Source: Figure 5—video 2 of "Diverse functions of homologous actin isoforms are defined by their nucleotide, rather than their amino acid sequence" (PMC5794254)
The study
Β- and γ-cytoplasmic actin are nearly identical proteins encoded by different genes. The authors used CRISPR/Cas9 to introduce five point mutations into the native mouse β-actin gene, so that it encodes γ-actin protein while the rest of the gene is left intact (allele Actbc-g, 'beta-coded gamma actin'). They then examined the mice and cells derived from them.

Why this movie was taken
It is part of a scratch wound assay on primary mouse embryonic fibroblasts isolated from E12.5 embryos. This movie shows Actbc-g cells; a companion movie shows control cells. A cell monolayer was scratched to make an 'infinite' wound and left to recover for 2 h before imaging. Single panel, phase contrast, 10X objective, no fluorescent marker. The monolayer edge faces cell-free space on the right. The figure gives the first and last frames as 0 and 600 min; with 121 frames this implies about 5 min per frame. No clock or scale bar is visible in the frames supplied.

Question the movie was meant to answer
How do the edge of the monolayer and the cells near it behave over time after scratching in fibroblasts carrying the edited actin gene?

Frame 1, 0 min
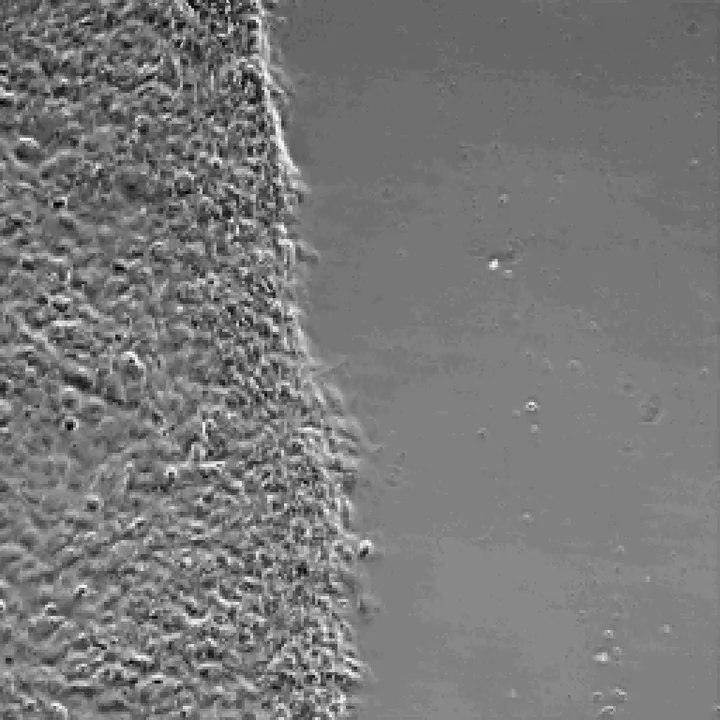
These are primary embryonic fibroblasts packed into a dense sheet, and the scratch has removed their neighbours on one side. Fibroblasts normally crawl by polymerising actin at the front into lamellipodia, gripping the substrate through integrin adhesions, and pulling the rear forward with myosin II. In a confluent layer, contact with neighbours restrains this protrusion, and a free edge releases it, so edge cells polarise toward the gap and those behind can follow. Here the edited β-actin gene makes γ-actin protein, so the cells should lack β-actin protein while keeping the rest of the gene. The assay therefore asks whether migration needs β-actin's own amino acid sequence, an answer that depends on the companion control.

After 2 h of recovery, the sheet is still a largely continuous front, and no cell has clearly migrated into the open space. Edge cells have nonetheless begun to respond: short, thin protrusions reach outward along much of the margin, most clearly in its lower half, while part of the upper margin stays smooth with a bright phase rim, probably where cells are thicker or the sheet was slightly lifted or retracted. The cells just behind the edge look especially crowded, perhaps compacted by the scratch, and individual outlines cannot be resolved there.

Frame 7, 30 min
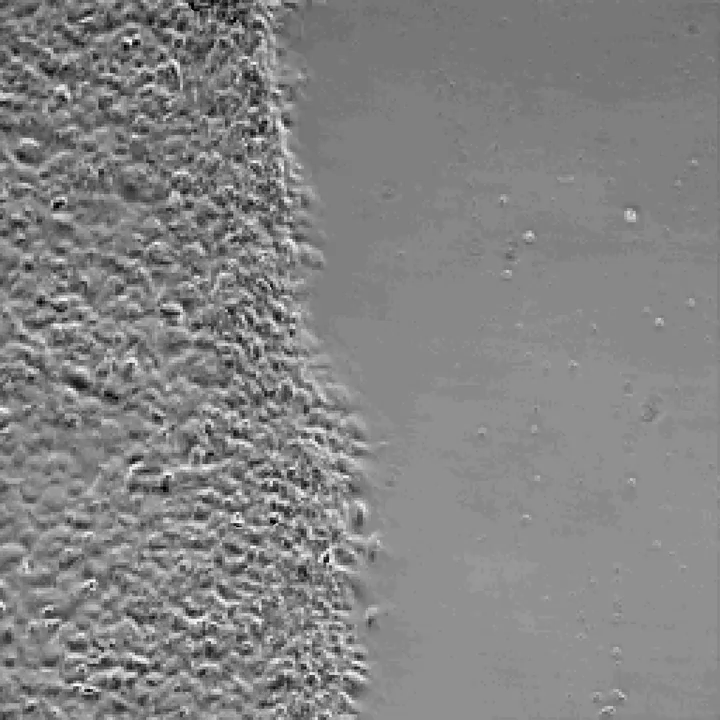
The edge cells are moving from tentative protrusion to spreading onto the open substrate. Thin, low-contrast cell fronts now fringe almost the whole margin and reach slightly farther out than before. The upper stretch, which was smooth, has joined in: its bright rim fades gradually while flat protrusions extend past it. This fits thick or slightly lifted cells flattening and gripping the substrate, although a small focus change could contribute to the fading. Lower down, a rounded cell at the margin also loses its brightness and becomes irregular, as if re-spreading.

Actin polymerisation is probably driving these fronts, so cells carrying the edited gene can still protrude. The cell bodies have barely advanced and the crowded band behind remains, so net sheet movement is small and no cell has clearly broken away. A few cells inside the sheet become rounded and refractile from about 15 min, perhaps entering mitosis or losing adhesion, but no division is resolved.

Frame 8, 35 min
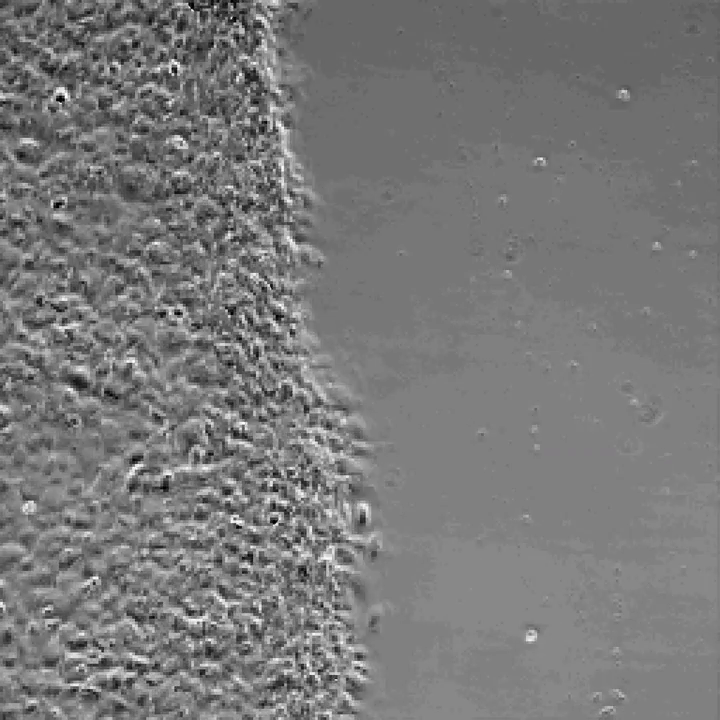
The sheet edge is essentially holding its position over these five minutes. The fringe of flat fronts still lines the margin but reaches no measurably farther, and the cell bodies and crowded band stay put. Fibroblasts typically crawl well under a micrometre or so per minute, so little net advance is expected in this time. Fronts may still be extending and retracting below what this resolution shows, so this is not evidence of a migration defect.

Individual edge cells do change shape. In the lower half, one cell at the margin becomes more refractile, with a sharper dark body and bright rim, probably because it is thickening or partly rounding as contraction outpaces adhesion. Farther down, a small bright protruding cell or process dims, consistent with flattening. Neighbouring cells are thus not changing in step.

Inside the sheet, a few bright, rounded profiles appear or sharpen. They could be cells rounding for mitosis or detaching, or loose cells drifting over the layer; no division is visible.

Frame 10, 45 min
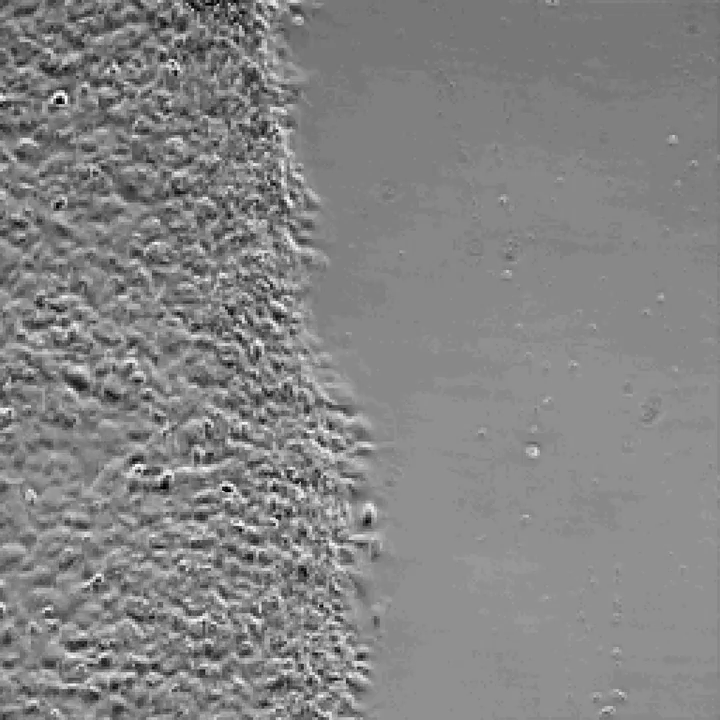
The edge cells continue to spread outward slowly, and the fringe is becoming better organised. Along the upper margin and at the shoulder where the sheet bulges outward, the flat fronts are slightly longer and more distinctly finger-like, pointing into the gap. The remaining bright rim near the top is breaking up. This is what polarised protrusion should look like, with actin assembly at the front outpacing retraction, but the gain is small and the crowded band behind has not visibly loosened.

The refractile marginal cell in the lower half stays thick yet shifts slightly outward, so its contraction has not pulled it back into the sheet. It may be partly detached or moving with its neighbours.

Inside the sheet, one compact refractile profile appears by 40 min and persists, while several others fade within 5–10 min. Loose bodies drift quickly over the bare substrate, so some short-lived profiles are probably floating cells; others could be re-spreading. No division is resolved.

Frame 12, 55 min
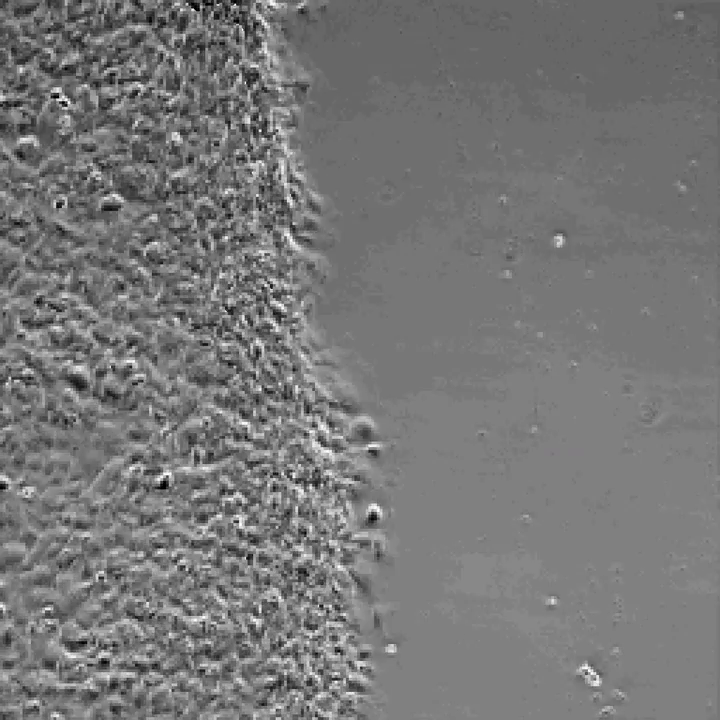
The edge cells keep probing the open substrate, but the sheet as a whole gains almost no ground. Flat fronts along the upper margin and shoulder reach slightly farther, and one thin process near the top stands out more sharply. The crowded band behind them stays put, so protrusion is still running ahead of cell-body movement, probably because bodies must release old adhesions and neighbours before they can follow.

At the outer shoulder, a smooth, rounded profile emerges by 50 min and is clearer at 55 min. It may be an edge cell rounding up or a large bleb, though a loose cell settling there is possible. The refractile marginal cell below it becomes more compact and edges outward again, so it has not re-spread.

Deep in the upper sheet, a compact refractile cell gives way at 55 min to two small, adjacent bright profiles. Division is possible, but daughters are not resolved, and a change in focus and brightness at 55 min makes fine contrast changes unreliable.

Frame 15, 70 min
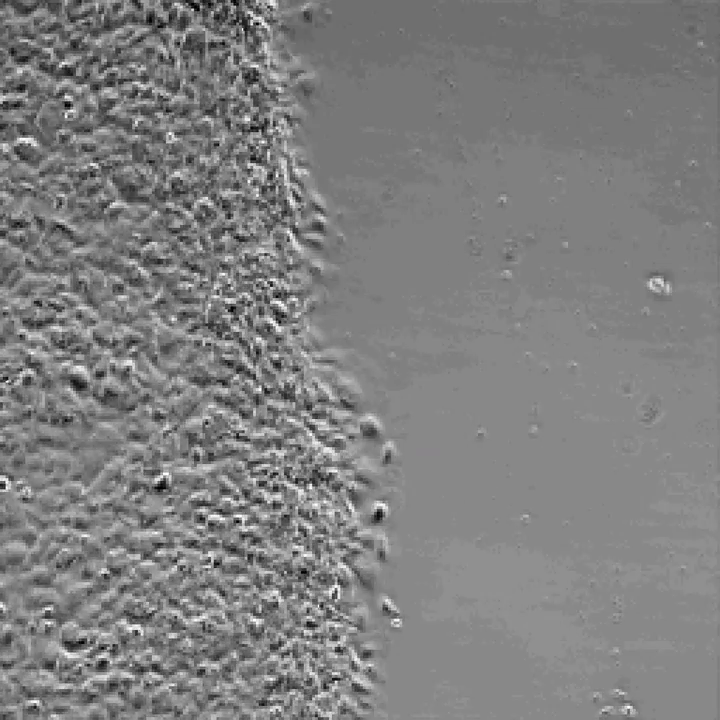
The leading cells in the lower half are now carrying their bodies outward, so the sheet is starting to move beyond protrusion alone. Several compact bodies, including the refractile marginal cell, shift modestly but steadily into the gap together. Smooth, flat material lies between them and the crowded band, probably thin spread parts of the leading cells. Myosin-driven contraction against adhesions at the front is a likely source of this advance. The band itself has barely moved, so followers still lag.

The rounded profile at the shoulder persists, shrinks and moves outward with its neighbours. That makes a bleb less likely than a cell body, since blebs usually retract within minutes. Along the upper margin, fingers become thicker and better defined, though sharper focus may contribute.

Inside the sheet, one refractile cell in the upper part loses its rim by 65 min, probably re-spreading, while another bright profile appears in the crowded band. The paired profiles persist, slightly displaced, but daughters remain unresolved.

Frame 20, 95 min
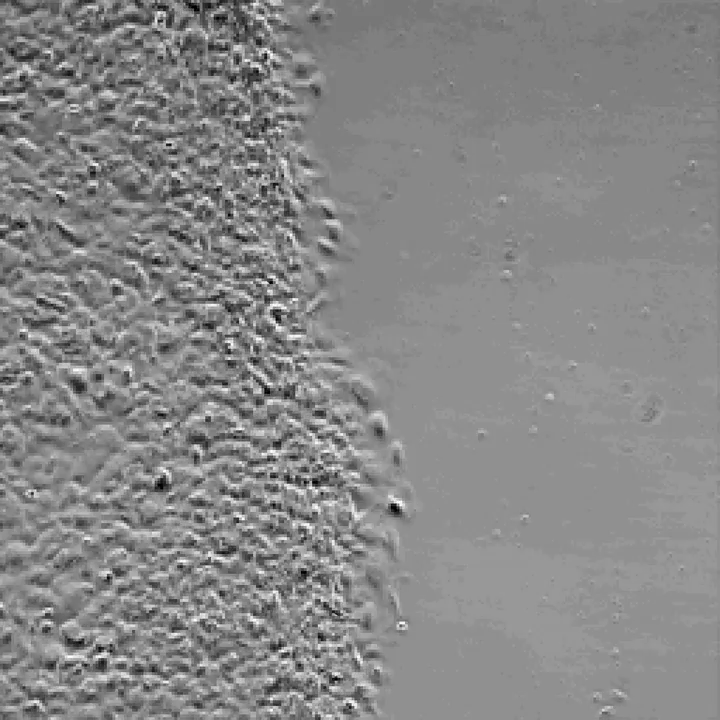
The edge cells are now advancing with their bodies as well as their fronts, in the upper margin as well as the lower half. The dark bodies behind the upper fingers shift outward by a modest, steady amount, and the bright rim behind them has largely broken up, consistent with thick edge cells flattening as they spread. Deeper cells barely move, including a persistent refractile one well behind the edge, so the advance is led from the margin. The crowded band looks slightly looser, though brightness and contrast change at 95 min.

The refractile marginal cell stretches toward the gap from 80 to 90 min, then becomes compact farther out, with thin material ahead of it. This resembles a crawl cycle of extension, grip and contraction, making passive detachment less likely. A lower edge cell thins into a slender process.

Within the band, one bright profile disappears by 95 min while another rounded one emerges. The earlier paired profiles are no longer distinguishable, leaving division unsupported.

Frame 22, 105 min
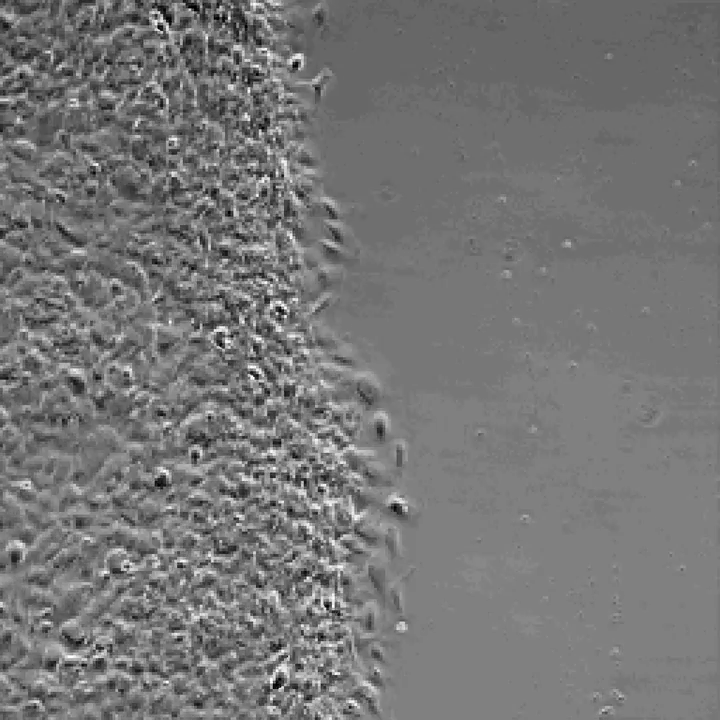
The leading cells consolidate their hold outside the sheet with little further advance, while a few individual cells change shape quickly. At the top of the margin, one edge cell extends a forked process into the gap by 100 min and keeps it at 105. Competing fronts are common in crawling fibroblasts before one adhesion site wins. Just behind it, a compact refractile cell appears by 100 min and persists, probably an edge cell rounding as contraction outpaces grip, though a loose cell settling there is possible.

The refractile marginal cell at the shoulder barely moves, consistent with a pause in its crawl cycle. Farther down, the slender process no longer visibly reaches the small bright body at its tip, which stays put; retraction is likely, and the body may be debris or a cell fragment.

Within the crowded band, one elongated cell becomes refractile at 100 min and compact by 105, and other rounded profiles appear. Mitotic rounding fits this speed, but so does loss of adhesion, and the contrast change at 105 min prevents reliable counting. No division is resolved.

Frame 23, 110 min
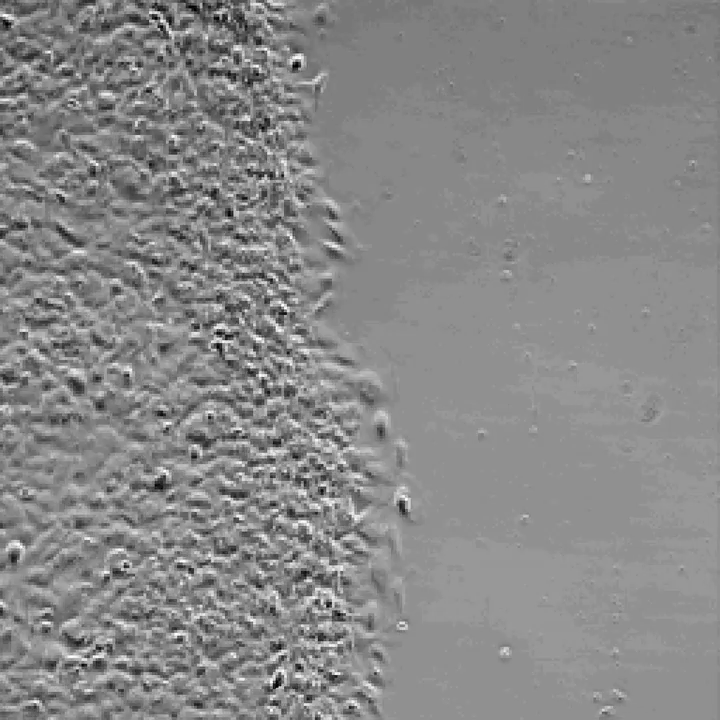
The leading cells mostly hold their ground over these five minutes, while the refractile marginal cell at the shoulder ends its pause. It shifts slightly outward and turns so that its body lies more nearly along the margin. Renewed contraction against a new grip is likely, although a weakly attached cell could also pivot this way. At the top, the forked process keeps both prongs but looks thinner, so neither adhesion site has clearly won, and the compact cell behind it stays rounded.

Within the crowded band, several profiles that were round and bright at 105 min lose their rims or become irregular. The image is softer overall, but rounded cells deeper in the sheet keep their contrast, so focus alone is a poor explanation. Mitotic fibroblasts usually stay round for tens of minutes, so profiles this brief fit transient loss of grip followed by re-spreading, or loose cells drifting past, better than division. No daughter pairs are resolved, and the band itself has not visibly advanced.

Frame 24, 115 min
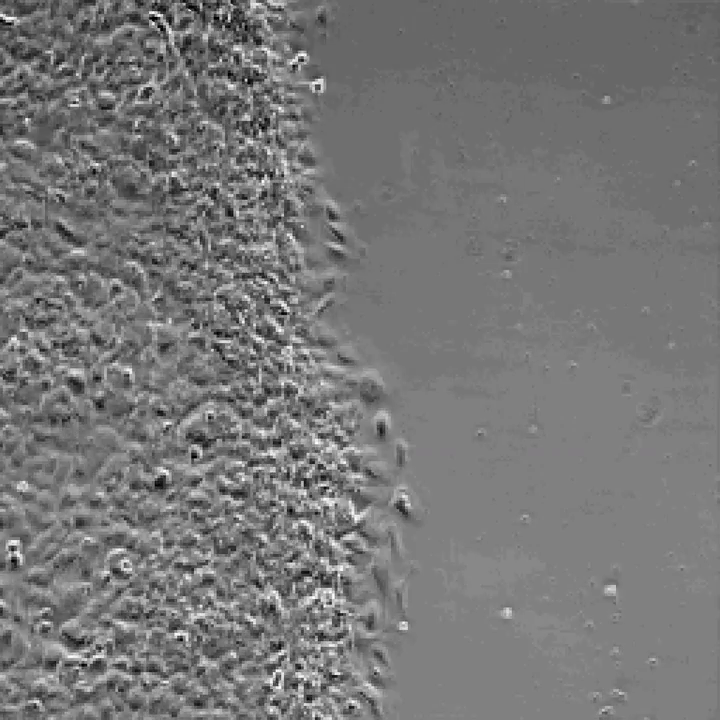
The leading cells gain little ground over this interval, but some individual cells reshape abruptly. At the top of the margin, the forked process is gone and a compact, refractile body sits where it branched. Both adhesion sites have probably let go, so contraction pulled the prongs in, although a loose body settling there could look similar.

Just behind it, the cell that had been rounded since 100 min now appears as two small, adjacent bright profiles. Deep in the lower sheet, another rounded cell likewise becomes two stacked profiles. Rounding followed by splitting is what cytokinesis would look like, making these the better division candidates so far. Blebbing, fragmentation or overlapping cells remain possible until daughters separate and re-spread.

The refractile cell at the shoulder keeps its place and appears slightly less rounded, with thin material ahead of it, consistent with renewed spreading. The crowded band stays put; its grainier look comes with an overall contrast change and is not evidence of widespread rounding.

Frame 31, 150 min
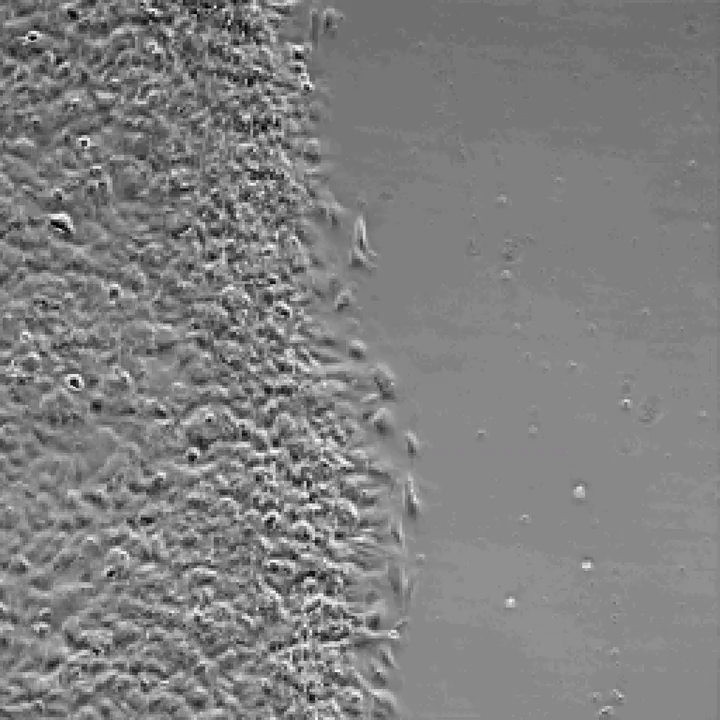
The sheet is advancing slowly, led by its edge cells, and cells behind them now seem to be joining in. The flat margin gains modest ground, and cells along the outer part of the crowded band stretch toward the gap, as expected once leaders free space and pull on neighbours. The refractile cell at the shoulder elongates from about 125 min but stays aligned with the edge, so spreading has resumed with little outward travel. Farther up, a leading cell moves out and is suddenly narrow and refractile at 150 min, probably contracting.

Both cells that were paired at 115 min have probably divided. The pair behind the top edge and the pair deep in the lower sheet lose their bright rims by about 125 min, yet each remains as two darker, flatter bodies side by side to about 140 min, as re-spreading daughters would.

The compact body at the top edge stays round to 130 min on a thin strand running back to the sheet, becomes two-lobed at 140 and is irregular and nearer the sheet by 150. Mitosis would look like this, but so would lost grip and re-spreading. The small lower body shifts mainly along the margin; it arrived from open space at 55 min, so it is probably loose material caught by edge cells. Two cells deep in the sheet become refractile by 140–150 min, from mitotic rounding or loss of grip.

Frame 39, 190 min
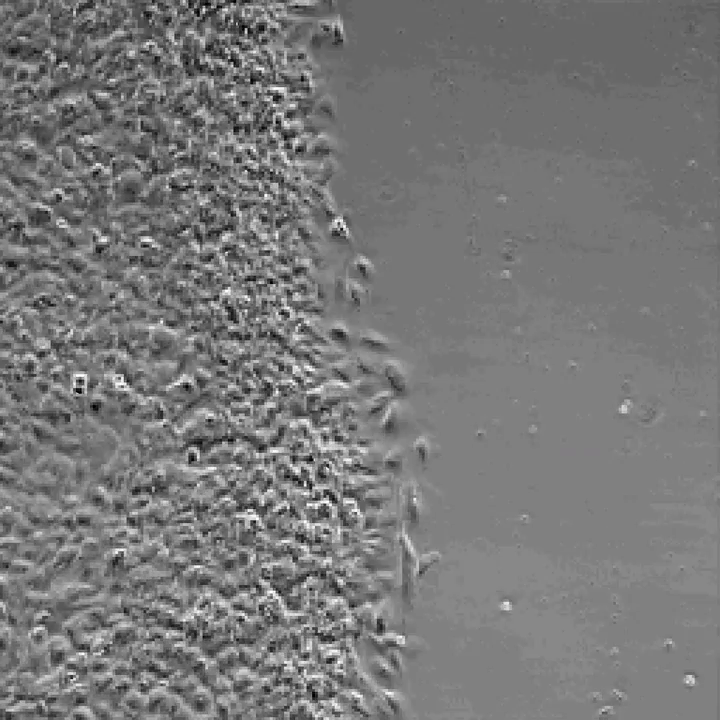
The sheet keeps creeping outward while several of its cells probably divide. Deep in the sheet, the lower of the two cells that turned refractile by about 150 min stays rounded in place, elongates around 175 and is two touching bodies by 190. Tens of minutes of rounding followed by splitting fits mitosis and cytokinesis. The upper one splits at 155 min; its halves lose their rims by 160 and lie apart as two flatter bodies at 165, so it has probably divided too. A third cell brightens at 170, pairs at 185 and flattens by 190, and a fourth, lying between them, rounds by 180–185 and pairs at 190.

At the top of the margin, a narrow cell rounds by 160–165 min, is two bodies at 170 and gives way by 180 to flat cells with long processes. Division is likely, although so short a rounding could also be two overlapping cells contracting and separating.

Elsewhere at the edge, leading cells gain modest ground and the crowded band lags. The narrow cell on the upper margin becomes a rounded body that draws back toward the sheet by 165 min. The flatter cell that stays outside was already distinct before 150, so the two are neighbours rather than daughters. Lower down, a cell aligned with the edge extends a new process into the gap from about 170 min, probably turning to crawl outward.

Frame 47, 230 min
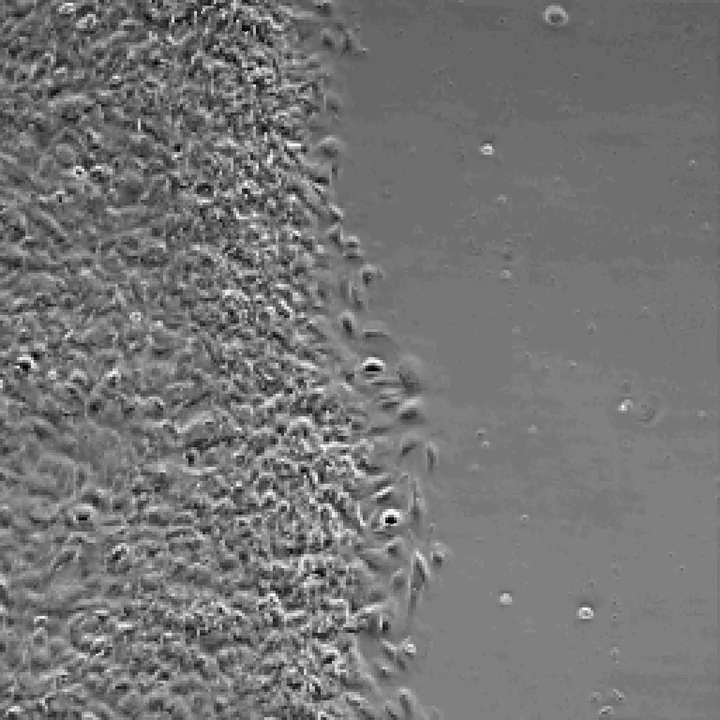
The sheet keeps advancing from its margin, and the outer cells are spreading apart as they go. Around the shoulder and below it, flat leading cells move modestly farther out and more separate, elongated cells lie between them and the crowded band, consistent with followers using the space leaders open. The process extended by the edge-aligned cell now looks like a compact body just beyond it, so it may have belonged to an overlapping neighbour. On the upper margin, the rounded body that had drawn back shifts outward and loses its brightness by about 225 min, probably re-attaching.

Two cells in the spread outer zone are strongly rounded by 225 min and stay put at 230. Mitotic rounding is plausible, but loose cells could also have settled there. Deep in the lower sheet, a cell rounded at 205–210 min pairs at 215 and is flat by 225, which resembles a quick division. The pairs seen at 190 min lose their rims by 195–205, one of them still as two bodies at 195, as re-spreading daughters would; none of these daughters can be followed further.

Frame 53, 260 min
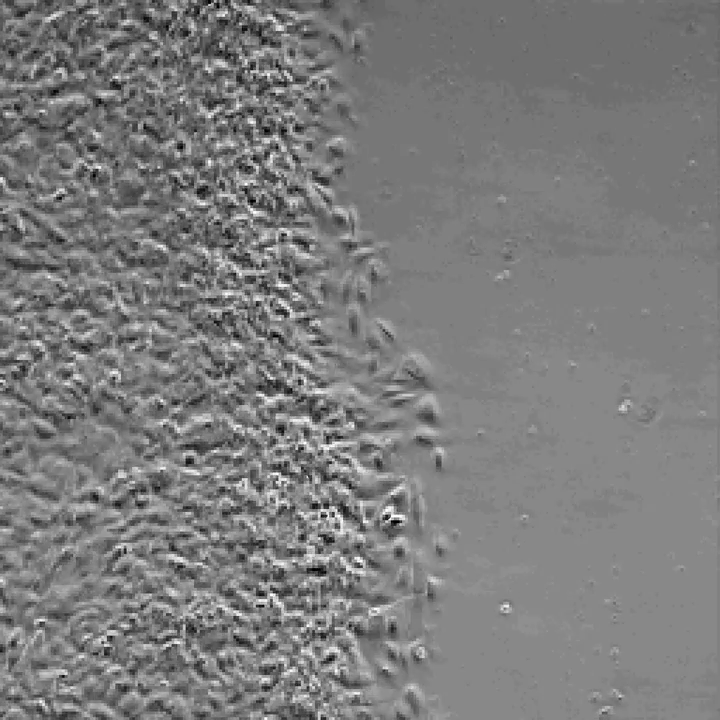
Two cells in the spread zone near the edge have probably divided, the clearest divisions so far. The one at the shoulder elongates at 235 min, is two touching bodies at 240 and flattens from 245, losing its bright rims by 250. The lower one stays round until about 240, splits by 245 and remains a refractile pair at 260, so its daughters have not re-spread. Rounding, splitting in place and, in one case, rapid flattening make settled loose cells unlikely. Cytokinesis depends on an actin–myosin II ring, so cells carrying the edited gene can apparently furrow, though final separation is not resolved.

Around them the sheet gains modest ground along the upper margin and shoulder, where leading cells stay flat and elongated. In the lower crowded band, small rounded profiles appear in clusters from about 245 min and some persist to 260. Local loss of grip, blebbing of dying cells or several divisions could explain them; individual cells cannot be traced.

